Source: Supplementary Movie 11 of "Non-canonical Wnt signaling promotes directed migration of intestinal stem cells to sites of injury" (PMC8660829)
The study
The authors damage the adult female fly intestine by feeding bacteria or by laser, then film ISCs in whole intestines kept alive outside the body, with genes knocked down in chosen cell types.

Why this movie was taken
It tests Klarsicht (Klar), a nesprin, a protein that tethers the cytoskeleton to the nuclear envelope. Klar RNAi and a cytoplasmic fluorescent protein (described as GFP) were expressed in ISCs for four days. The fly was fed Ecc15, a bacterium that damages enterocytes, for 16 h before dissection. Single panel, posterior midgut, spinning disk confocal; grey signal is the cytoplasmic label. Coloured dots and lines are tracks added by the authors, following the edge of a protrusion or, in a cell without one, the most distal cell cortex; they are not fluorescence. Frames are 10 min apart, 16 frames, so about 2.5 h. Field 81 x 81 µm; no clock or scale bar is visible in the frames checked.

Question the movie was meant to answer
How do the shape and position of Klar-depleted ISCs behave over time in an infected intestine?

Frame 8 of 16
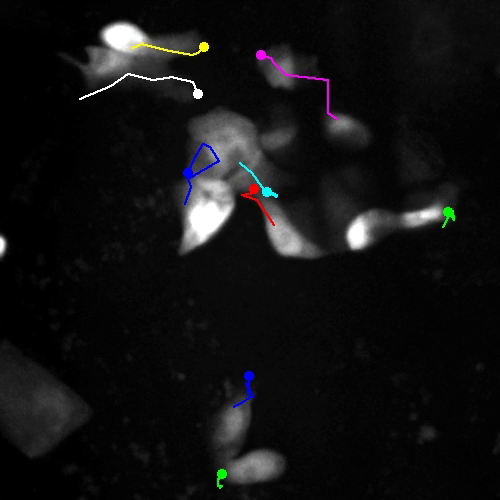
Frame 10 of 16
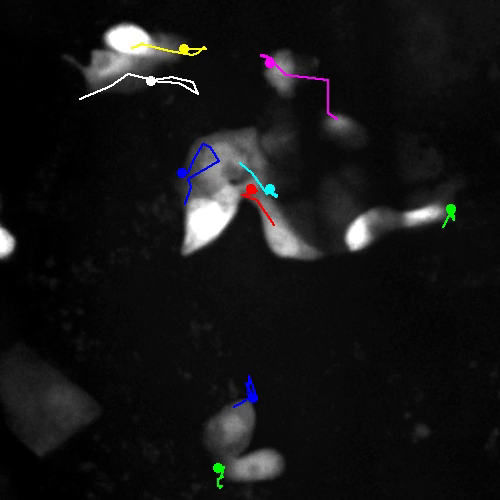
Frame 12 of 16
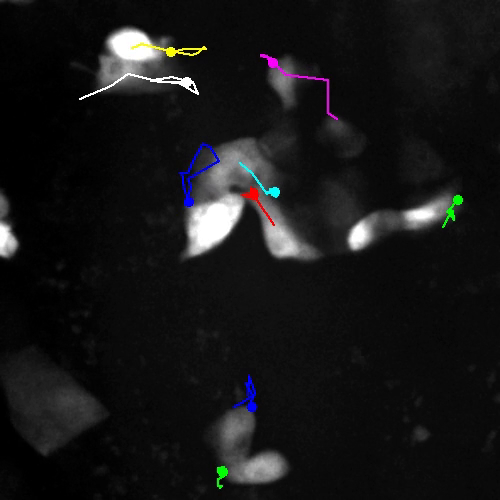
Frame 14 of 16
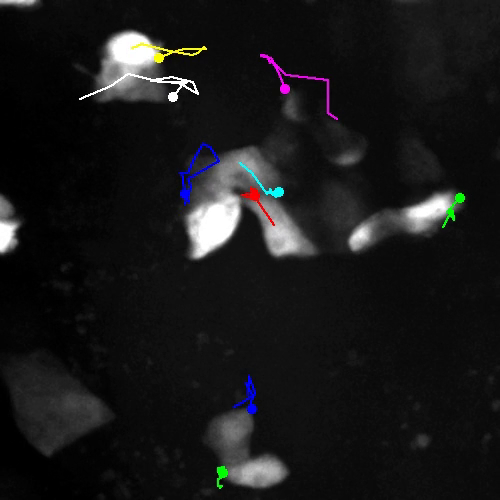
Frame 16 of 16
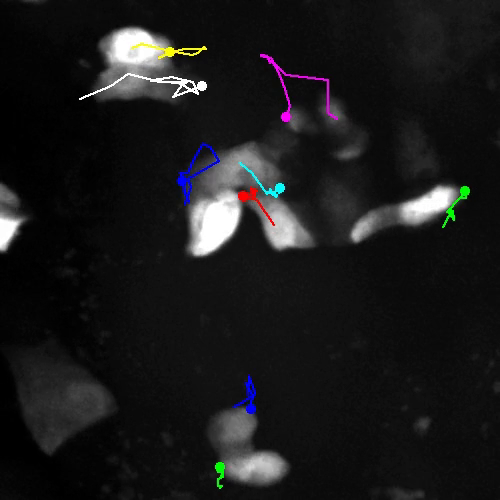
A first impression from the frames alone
A long-static process swells into the main cell mass while the original body empties. Seen: the process keeps its length and width for about 100 min, then widens (about 3 to 4.5 µm) and brightens over 50 min while the round body thins and dims. The swelling is at the far end and ends as a bright head with a thin rear. Inference: after a long static phase the cell body is moved along a pre-formed process, by rear squeezing or adhesion at the tip. A cell depleted of a nesprin would not be expected to do this if Klar were always needed. Incomplete knockdown, two overlapping cells or refocusing remain possible. The nucleus is unmarked.

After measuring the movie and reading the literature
Brightness shifts between two fixed cell lobes
In one elongated stem cell (or two touching cells) lacking the nuclear tether Klar, the thin right-hand part fattens and brightens over 40-50 minutes while the round left-hand part shrinks to under half its signal, but neither part travels, so a cell body sliding along the process is not seen.

What cannot be settled comes first. This is one structure, 1 of 9 tracked cells in the only Klar RNAi movie, with no nuclear or membrane marker. Whether it is one cell, and where its nucleus lies, is untested. Label is not conserved: the total rises about 30% between frames 11 and 15, against 5-21% in neighbours, although saturation blurs both.

After injury, fly intestinal stem cells extend a protrusion, move the cell body forward and retract the rear. The source paper reports that losing the nesprin Klar leaves protrusions largely intact but keeps most bodies in place. The first reader saw a cell here that seemed to do the missing step late.

The change is real in the pixels. The process widens from about 2.3 to 4.2 µm. From the frame 6-11 average to frame 15 its signal rises 2.5-fold while the body falls to 45%, in the same direction at every threshold. Neighbours brighten, so the body loss runs against the field, while part of the process gain may not be special. Dim enterocytes on both sides stay flat, against a simple tilt.

The reading that a body is moved along the process is not borne out. Two lobes with a dim trough persist in every frame; their main peaks hardly move and no bulge crosses. The combined centre shifts 6.7 µm only because the balance changes. The same measurement finds a moving body where one is visible: one Movie 25 cell, with normal Klar, moves as a single mass across about 14 µm and leaves a thin tail.

Two explanations remain close. One cell may have shifted cytoplasm through a neck (about 45%); the timing and the authors' single outline favour it. Or two cells lie end to end (about 38%): the neck is as wide as the process but five times dimmer, and a dumbbell in Movie 25 separates in two. Opposed lobe changes do not decide, since 2 of 5 control pairs show them. Focus or display effects take about 17%. Rear squeezing, tip adhesion and nuclear transport without Klar are untested.

A moving cell would not contradict the paper. Supplementary Fig. 3C shows this movie, shift visible but uncommented, and plots about 10% of Klar RNAi cells migrating, up to about 22% in one fly. Process first, body later is known in neurons. What remains new is a single ambiguous exchange between two fixed lobes. Nuclear and membrane markers with full z-stacks would settle it.

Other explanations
1. Two abutting cells changing shape or depth together (about 38%).
For: dim gap with a steep rise near x=404 in nearly every frame; both lobes near display saturation before the event; 1 dumbbell in Movie 25, tracked from both ends, separates into two.
Against: the coincidence in time; the authors' single outline; with a fixed split, 3 of 5 control pairs or dumbbells drift only 0.05-0.09 in share over four frames, against 0.39 here. The other 2 give 0.16 (Dsh dumbbell) and 0.24 (an Arp3 pair), probably from cells crossing the split, so the null is not clean.

2. Focus, tilt or display scaling (about 17%).
For: background climbs 0 to 13; neighbours brighten; bright rims appear near by; the methods passages read do not say whether frames are projections; the bottom pair drifts up to 2.4 px per step in frames 12-14.
Against: dim enterocytes either side are flat in frames 11-16; the body loses area as well as brightness. Local axial motion is not excluded.

3. True travel of body plus nucleus along the process (a subset of the one-cell reading, about 15%). The travelling-body control, 1 cell in Movie 25, moves its peak from 27 to 123 px and its centroid about 14 µm. The target does not. Passage of a nucleus within one 10 min gap is not excluded.

4. Incomplete knockdown. Would explain real movement; cannot be judged here.

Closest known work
- PMC8660829 (source, opened): nearest. Same: Klar RNAi ISCs elongate, a minority migrate. Left as new: only the uncommented, reciprocal brightness change between two fixed lobes in one structure.
- PMC11790904 (opened). Neurons: leading process extends, then rear actomyosin moves the soma; blocking this gives longer processes and poor soma movement. Same: process first, body later. Differs: neurons, soma travels, no nesprin test in passages read.
- PMC7490296 (abstract only). Review of saltatory neuronal migration; same sequence.
- PMC9750024 (abstract only). attP40 insertions can lower the other fly nesprin, Msp-300; background issue only.
- Five further result lists held no other fly ISC paper describing this, judged from titles and openings.

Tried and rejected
- First segmentation box clipped the process; replaced in checks.
- Nearest-seed splitting of pairs was unstable; fixed splits still fail where a cell crosses the split.
- Opposed increments as proof of one cell: rejected, because 2 of 5 controls show them too.
- Locating the nucleus from the cytoplasmic label: the cores are saturated. In Movie 2 nuclei are brighter in that channel (about 155 against 99), possibly by overlap or thickness, so brightness cannot identify a nucleus.
- Simple left-right tilt: dim enterocytes flat on both sides.
- Conservation of label: not met, total up about 30% against 5-21% in neighbours.

